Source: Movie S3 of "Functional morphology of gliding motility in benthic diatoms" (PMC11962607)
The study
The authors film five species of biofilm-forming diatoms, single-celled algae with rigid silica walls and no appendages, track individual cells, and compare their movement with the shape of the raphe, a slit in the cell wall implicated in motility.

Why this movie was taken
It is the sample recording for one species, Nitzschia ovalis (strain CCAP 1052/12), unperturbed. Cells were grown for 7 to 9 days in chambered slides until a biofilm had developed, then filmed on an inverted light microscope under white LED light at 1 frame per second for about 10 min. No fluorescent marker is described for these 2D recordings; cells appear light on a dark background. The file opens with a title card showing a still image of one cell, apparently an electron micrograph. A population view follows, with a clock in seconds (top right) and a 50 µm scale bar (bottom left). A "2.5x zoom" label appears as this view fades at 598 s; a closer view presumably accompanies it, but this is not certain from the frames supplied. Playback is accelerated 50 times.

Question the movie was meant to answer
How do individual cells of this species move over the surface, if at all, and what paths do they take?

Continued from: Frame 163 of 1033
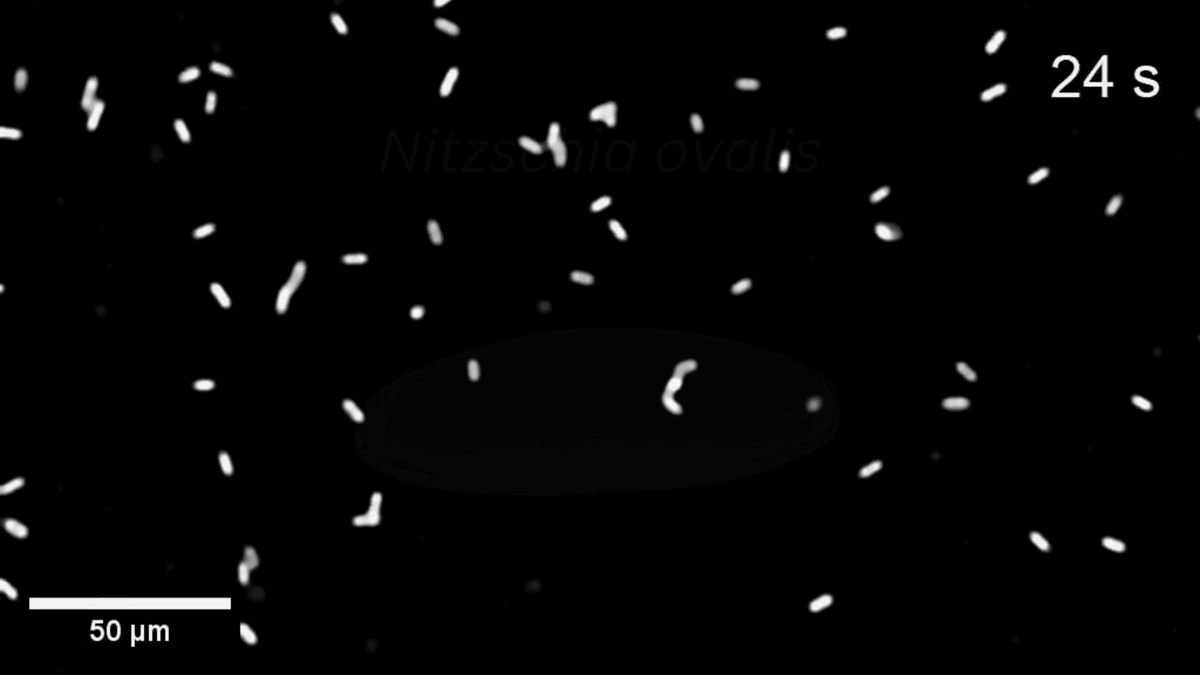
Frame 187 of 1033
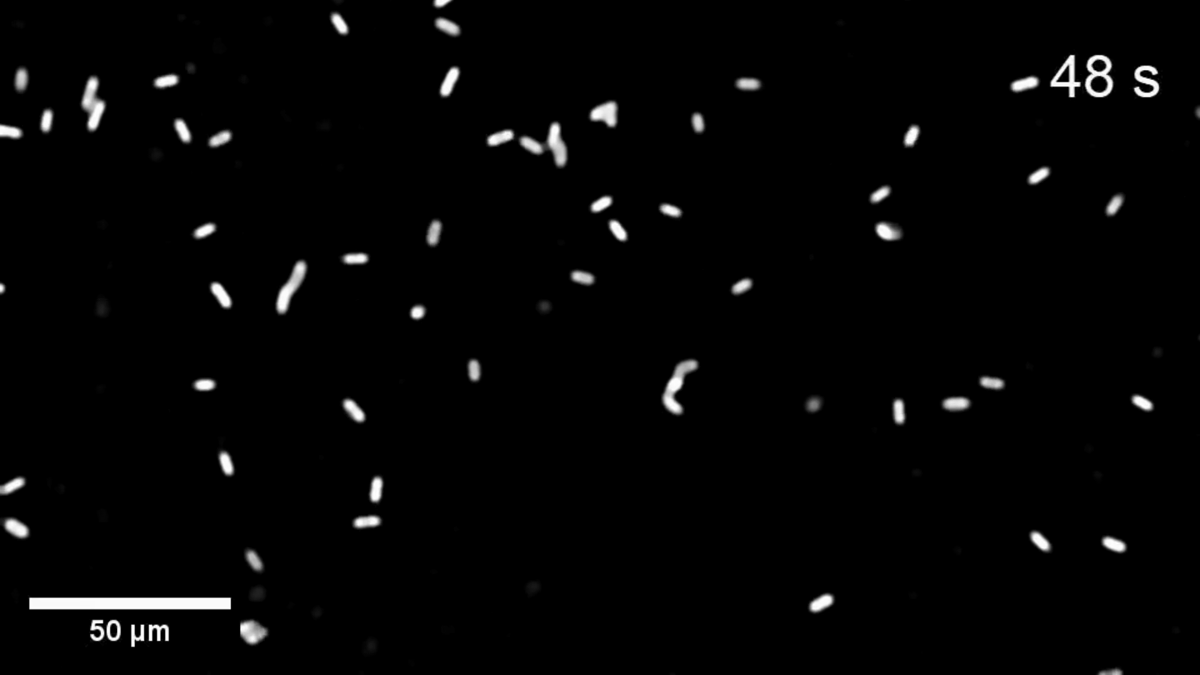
Gliding *N. ovalis* cells now trace sustained arcs, each keeping one turning sense while its speed changes, and some run an arc backwards. At the upper left, the counterclockwise cell pushes between two neighbours, pulls free and bends from upward to downward travel at about 2.7 µm/s, on a radius near 21 µm. A cell right of centre curves clockwise through roughly 100° while accelerating from about 0.2 to 3 µm/s.

The cell above the still, horizontal cell at right stops at about 25 s and backs some 7 µm by 48 s over the arc it has just made, its tilt unwinding to within a few degrees at each place. That fits reversed traction along the same stretch of raphe, which would fix the curve; the raphe itself isn't visible. A cell at the lower right creeps backwards about 4 µm by 32 s, then reverses and glides at about 1 µm/s, curving counterclockwise. Apparent resting can therefore hide very slow gliding.

A new arrival from the top edge passes two still clusters at about 3.5 µm/s without displacing them, so they are probably firmly anchored. The L-shaped pair at the lower left separates as one cell slides about 4 µm away, so some lobed bodies can come apart. Most other cells remain still.

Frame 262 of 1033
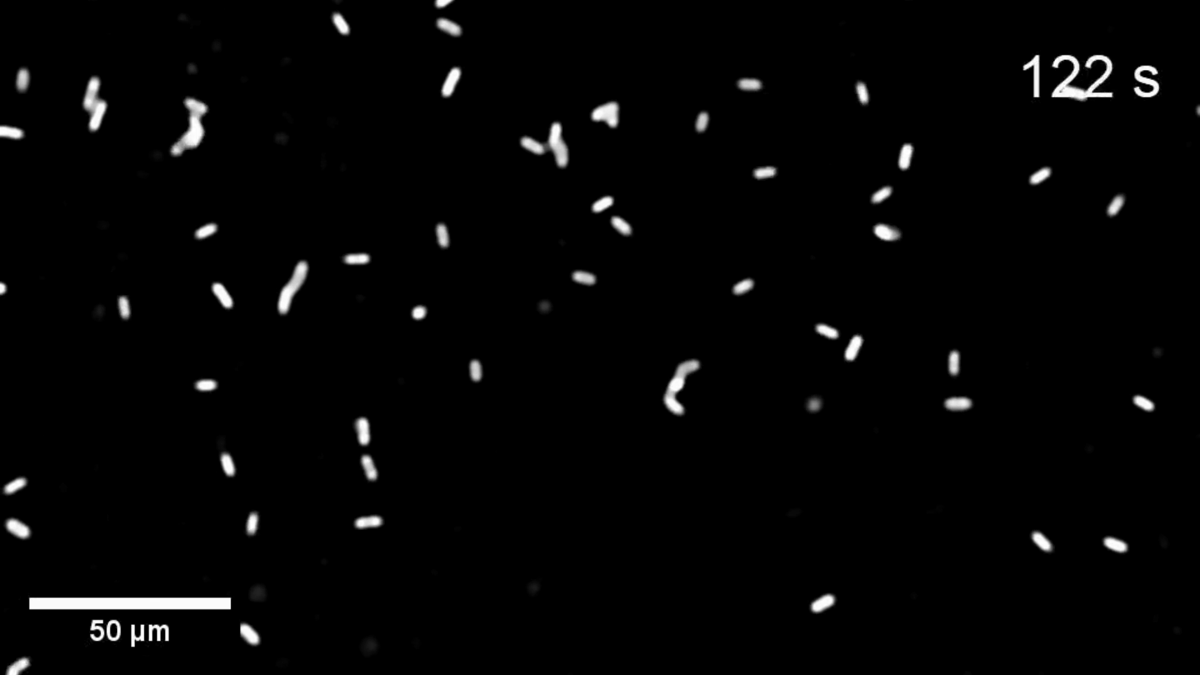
*N. ovalis* gliding closes into full circles. At the upper right, one cell runs a complete clockwise circle between about 44 and 86 s at 3 µm/s, on a radius near 18 µm, and ends where it began with no reversal. The cell beside the still, horizontal cell at right centre turns the other way, through roughly 270° counterclockwise, on a tighter loop about 18 µm across and at only 0.3–0.9 µm/s. Both senses therefore occur in one unperturbed population, so no shared cue or flow sets the turn. The side or raphe region touching the surface could choose the sense and radius, with motor output or adhesion setting the pace.

The neighbour to its left shuttles: it rises about 6 µm, backs down some 4–5 µm from about 70 to 94 s, then reverses again and glides off along the same line at about 1 µm/s. A lower-left cell likewise backs up about 3 µm after 110 s without turning around. Reversal is thus a recurring behaviour, most simply a switch in traction direction.

At the upper left, gliding cells repeatedly meet, part and finally form a lobed body, directly showing that such bodies can assemble from separate cells. The older lobed bodies and many single cells remain still.

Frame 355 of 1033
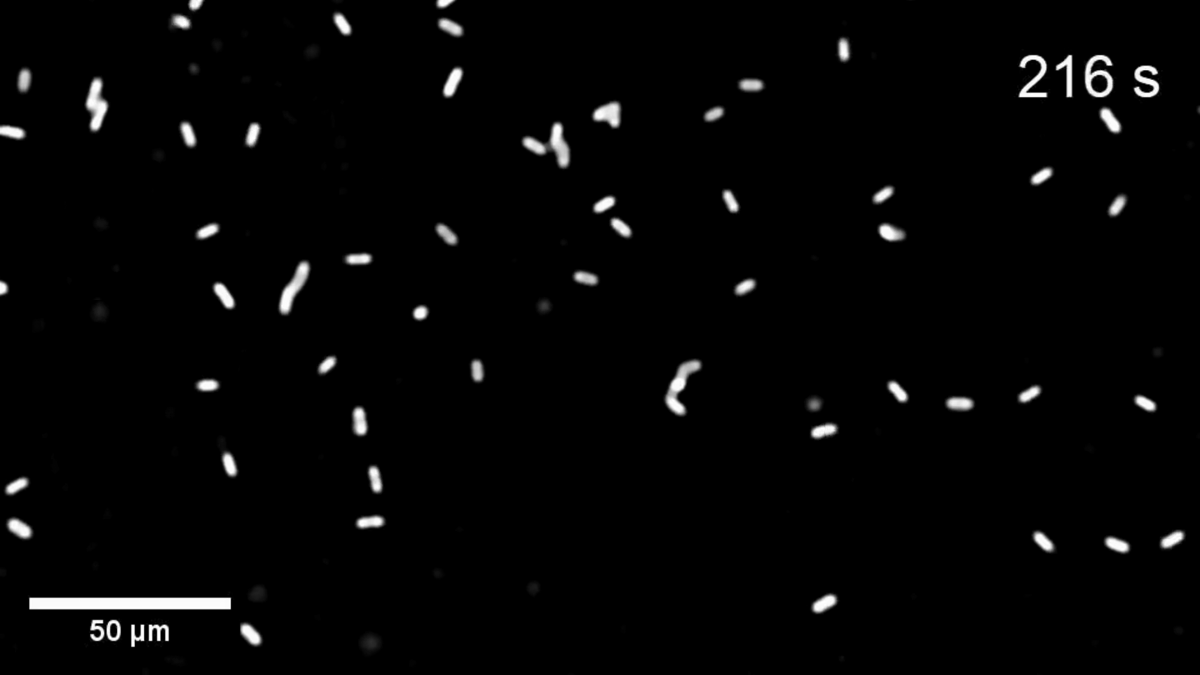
Circling is now the commonest path of fast *N. ovalis* cells, and circle size varies several-fold. At the upper left, a cell makes nearly three clockwise turns on a radius of only 6–7 µm, about one body length, at some 2.5 µm/s. Beyond the upper-middle group, a cell sweeps about 290° clockwise on a radius near 28 µm at 4.2 µm/s, and one at the right completes a counterclockwise loop about 45 µm across. In another raphid diatom, tight turns occur when one raphe branch touches the surface and gentle ones when both do [PMC13056149]; such a switch could explain this range here, but contact isn't visible.

Slower cells shuttle. The one left of the still, horizontal cell turns back at about 142 s and retraces some 30 µm of its own arc by 184 s, with nearly the same tilt at each place. The cell that emerges from contact with the still cell creeps counterclockwise, then backs up about 7 µm between 188 and 200 s. A cell at the upper right likewise slips back after 200 s.

The lobed body that assembled at the upper left comes apart by 186 s, so even multi-cell contacts are temporary. The older lobed bodies and most single cells remain still.

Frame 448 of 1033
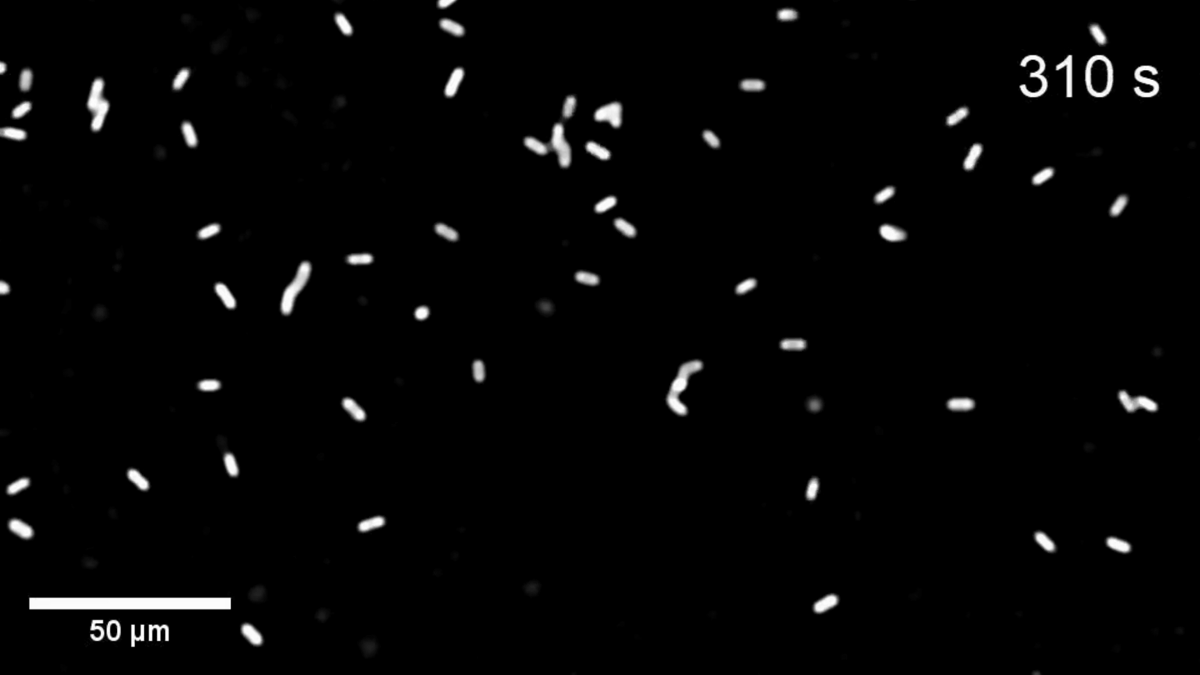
Reversal returns an *N. ovalis* cell to a path it has used before. The cell left of the still, horizontal cell creeps about 4 µm toward it by 240 s and backs to its 216 s position by 262 s. It then speeds up over the next 48 s, from about 0.4 to 0.8 µm/s, while its axis turns roughly 50° counterclockwise. It has already run this same curve out and back, and its tilt at a given place repeats within about 5°. A fixed guiding geometry, presumably the raphe, would give such repeatable arcs whichever way the motor pulls.

Speed is less fixed. The lower-left cell that had only crept and shuttled now crosses the middle of the field at up to 3.5 µm/s on a shallow clockwise arc. A cell, probably this one, leaves contact with a resting neighbour after 262 s and bends clockwise at 1–1.3 µm/s. At the upper left, a cell sweeps about 190° counterclockwise on a 22 µm radius at 3.5 µm/s.

At the lower left, a cell glides down onto a nearly horizontal resting cell, and by 262 s one cell leaves leftward. The visitor most likely slid past and pivoted its host about 10°, so resting cells can probably yield slightly when pushed. The older lobed bodies stay put.

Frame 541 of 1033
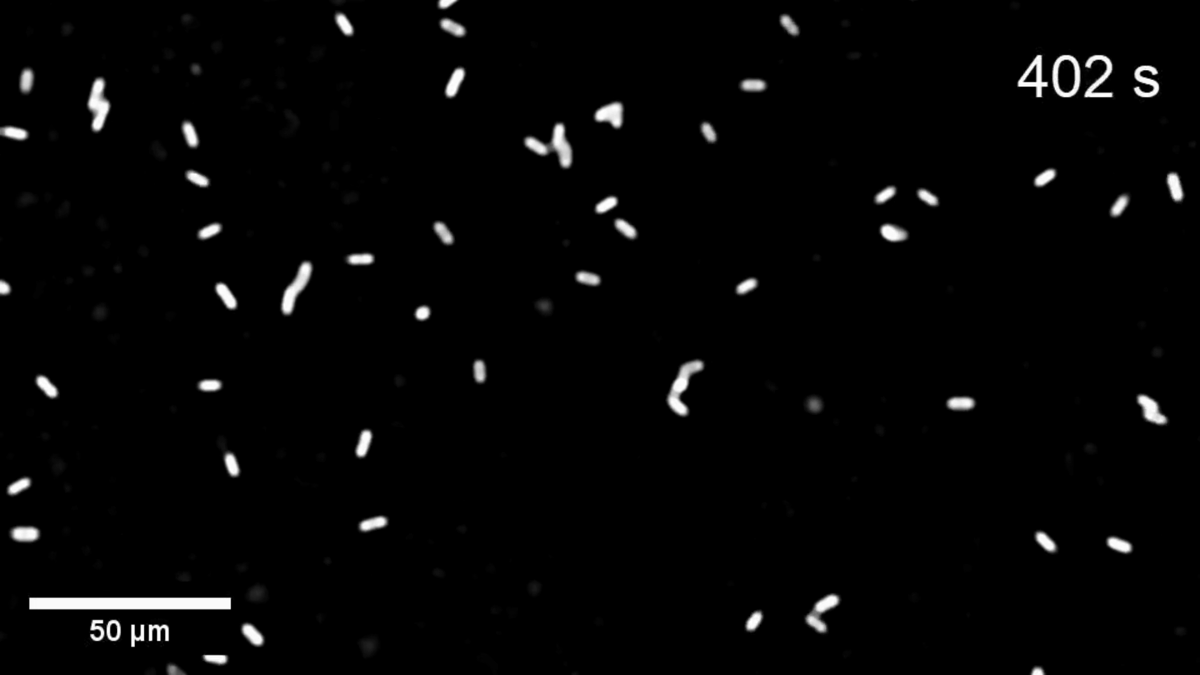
A slow shuttling *N. ovalis* cell can become a fast circling one. The cell that had shuttled left of the still, horizontal cell accelerates from under 1 to 2–4 µm/s and carries its counterclockwise curve into a full loop, on a radius of roughly 25–30 µm, by about 380 s. It grazes the still cell at 346 s, which stays in place and doesn't stop it. At the upper left, counterclockwise circles of about 23 µm radius are run repeatedly at 3.5–4 µm/s. Circling thus recurs and persists, as steady traction along a curved contact line would produce.

Gliding and resting look like ends of a continuum. One lower-left cell barely creeps at first, then speeds up to roughly 0.7 µm/s by 370 s, covering over 30 µm in all; gradual recruitment of motors or loosening mucilage could explain so slow a start. To its right, another advances only about 10 µm in 92 s, yet turns about 65° clockwise on a radius of 8–9 µm, so slow cells can turn tightly too.

At the far lower left, a visitor presses on a resting cell, which by 356 s lies about 30° further round and stays so, supporting passive yielding. A cell at the upper centre right rocks through large angles with little net travel, perhaps tethered near one end. The older lobed bodies hold.

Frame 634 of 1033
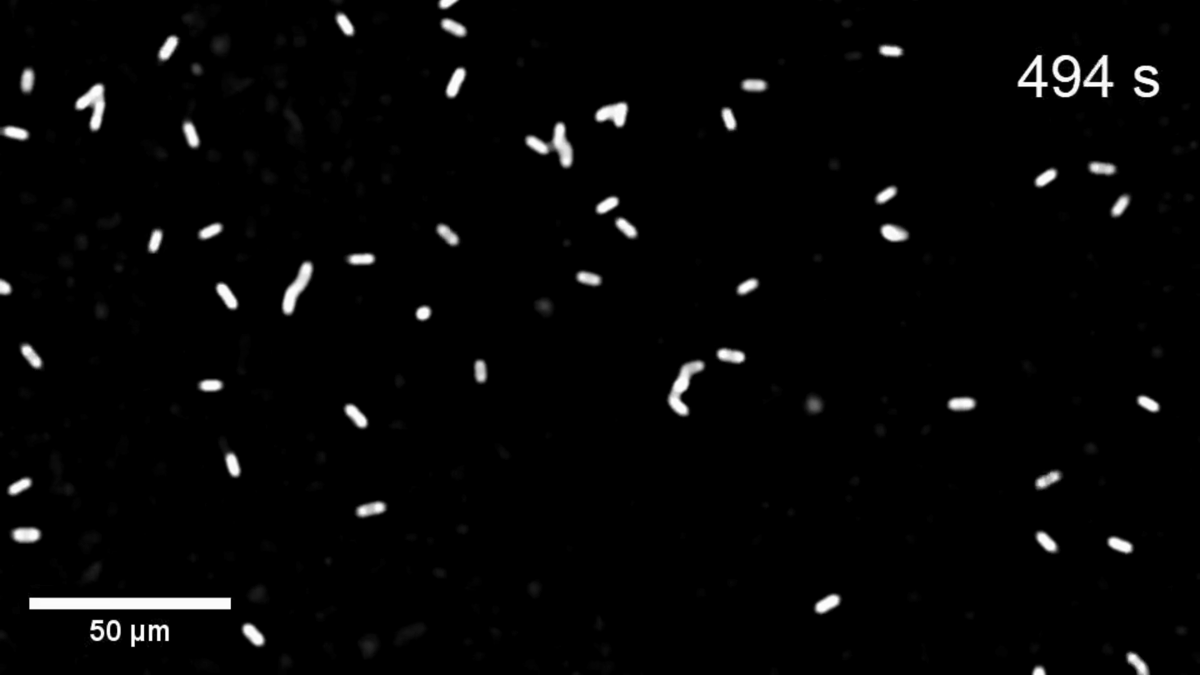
Fast *N. ovalis* cells keep crossing the field on long curves while slow ones run back along their own. On the right, two cells sweep counterclockwise through roughly 140–200° at about 4 µm/s on radii near 40–50 µm, wider than the circles at the upper left, so radius differs between cells or contacts.

A cell near the left edge glides outward at about 0.6 µm/s, halts with its tip always in view, then after about 458 s returns along the same track at roughly 0.3 µm/s, with its axis regaining its earlier tilt. It is therefore one cell that reversed its traction. The slow cell at the lower left that had made the clockwise arc rests, then moves about 7 µm after 418 s while turning some 50–55° counterclockwise over the same curve, unwinding it.

Just below it, a visitor strikes a resting cell at about 416 s, and within 2 s that cell lies 4 µm to one side with its tilt unchanged; the visitor then glides off. It was most likely shoved, since raphe traction should act lengthwise. A second visitor, touching its end at about 480 s, leaves it in place.

At the upper left, visitors arrive around 448 s and the two-cell body becomes a lasting V, rearranged by pushing or by exchange of cells. The older lobed bodies hold.

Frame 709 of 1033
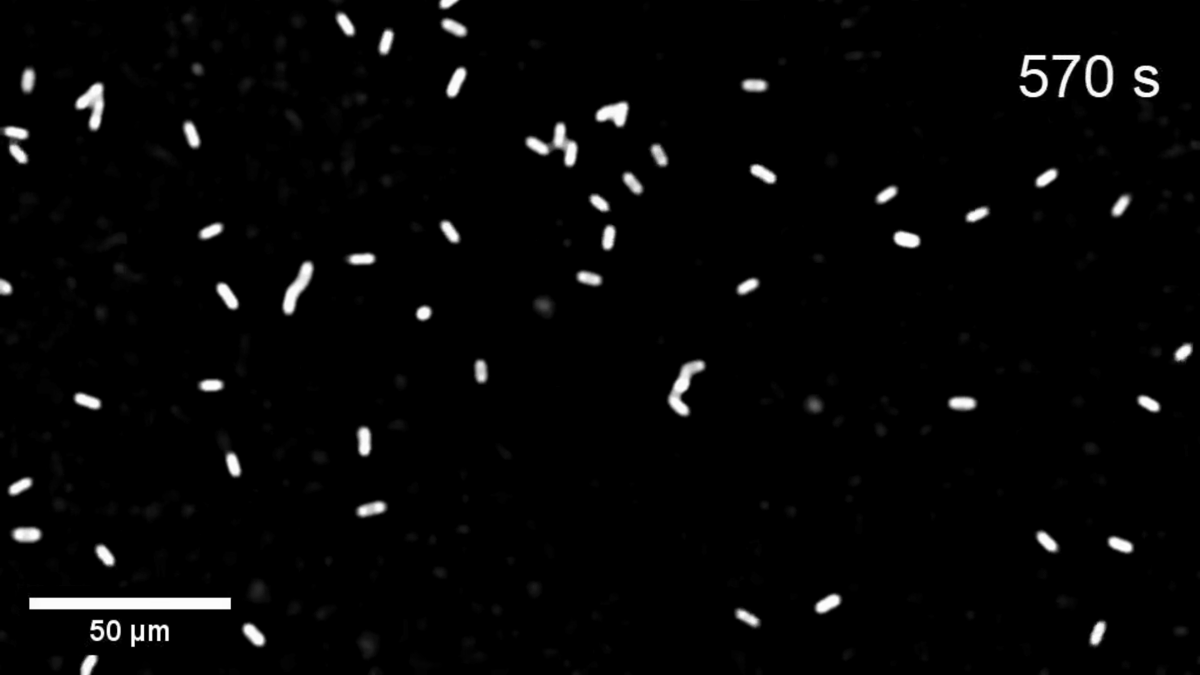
One *N. ovalis* cell reuses a single arc in both directions, which fits one raphe whose direction of pull switches. The cell beside the lobed body at centre rises along a counterclockwise arc, backs off at 514 s, rises again from 518 s, comes back down the curve from about 540 to 558 s, and rises once more at about 3 µm/s by 570 s. It can be followed throughout and touches no other cell on the way, so these are true reversals that no collision triggered, each with matching tilt. The slow lower-left cell rests until about 532 s, then moves some 6 µm while turning about 40° clockwise, undoing its previous turn on the same 8 µm radius. The returner at the left edge instead fades from about 0.4 to 0.15 µm/s.

Gliders also rearrange resting neighbours. Two visitors reach the pair below the upper-middle cluster, which has stayed put from the start, and by 536 s its cells lie 3–6 µm away and turned by 50–65°. Pushing is the likeliest cause, though contact could have roused their own motors. At the right, a visitor touches a plump resting cell at 558 s and passes on, leaving it 3–4 µm further along. Two cells in the upper-middle core have begun to separate, so even that contact wasn't permanent.

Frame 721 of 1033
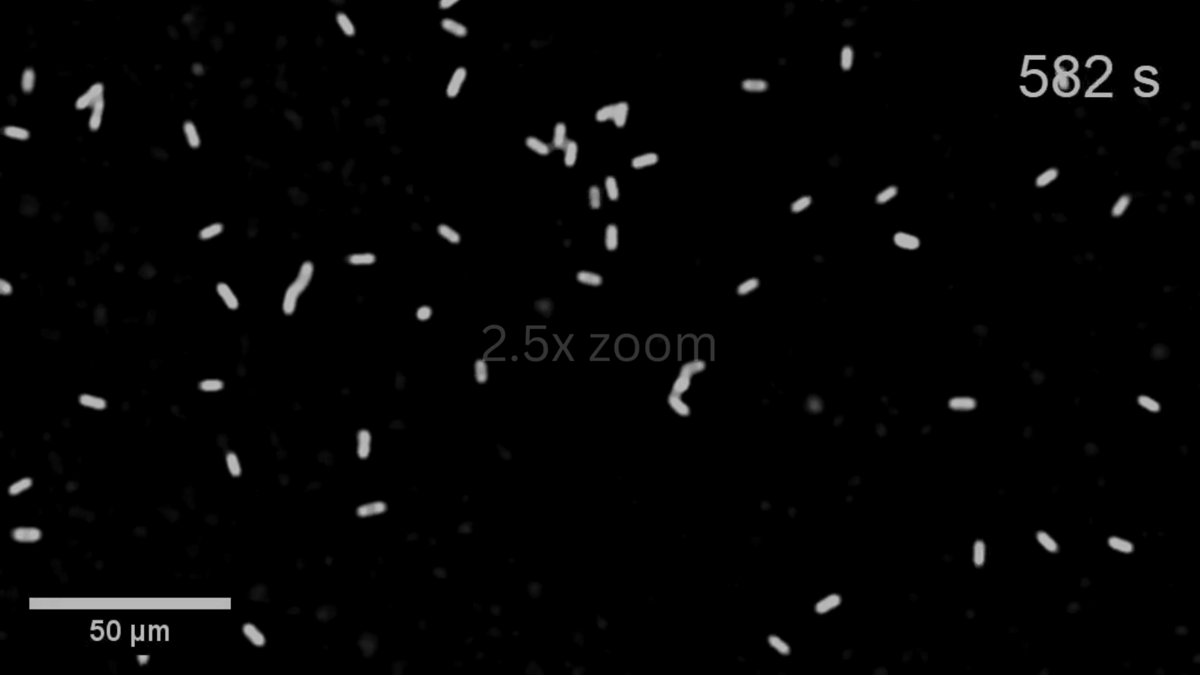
Gliding *N. ovalis* cells differ in how tightly they turn as well as in pace, so one raphe-set radius can't describe them all. Near the upper-middle group, one cell covers about 50 µm in 12 s at a steady 4.3 µm/s along a shallow counterclockwise arc, with a radius of roughly 45 µm. A dimmer neighbour turns counterclockwise through nearly a half circle of about 9 µm radius, at 1–3 µm/s. That repeats the earlier tight radius, but which raphe region grips could differ between cells or episodes.

At 578 s the tight-turning cell touches a third cell, which by 580 s has swung roughly 60–70° clockwise. It was probably levered round, though its own traction could contribute.

At the right, a mover meets a resting cell near 576 s and passes upward without displacing it, so adhesion also varies. Another cell, heading for the upper-middle group, slows to about 1.3 and then speeds up to 4.4 µm/s. The lobed bodies hold; the overall dimming is an editing fade.

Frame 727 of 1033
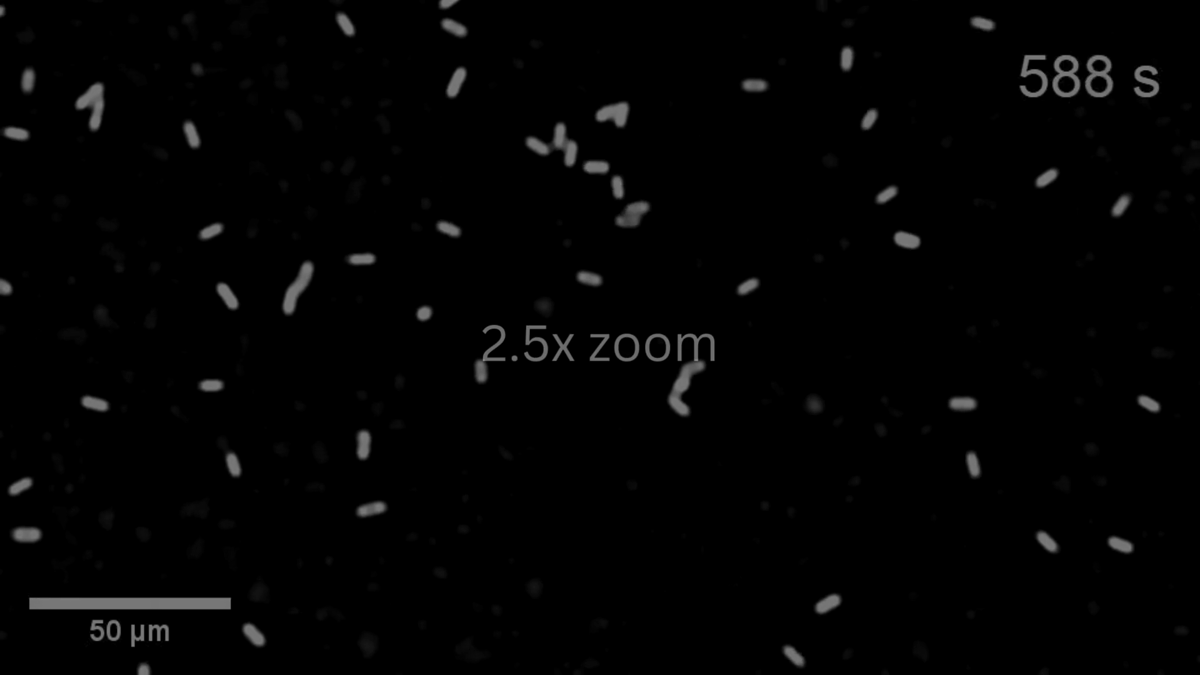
Fast gliding in *N. ovalis* can be sustained in open space, while contact interrupts it only briefly. At the upper right, one cell covers about 27 µm in 6 s at 4.4–4.9 µm/s, turning roughly 25° counterclockwise. A cell nearer the lower right travels about 22 µm at 3.7 µm/s on an almost straight path. These gentle curves strengthen the case that no single turning radius describes all cells.

In the upper-middle group, a cell slows from about 3.4 to 0.6 µm/s as it crosses a neighbour's end, then leaves at about 2 µm/s. As it leaves, the neighbour shifts some 2 µm the opposite way, keeping its tilt. Recoil against the departing cell's traction could explain this, though the neighbour might move by itself.

Just below, the tight-turning cell meets another and they overlap by 586 s, perhaps one riding over the other; their identities then become uncertain. The lobed bodies hold.

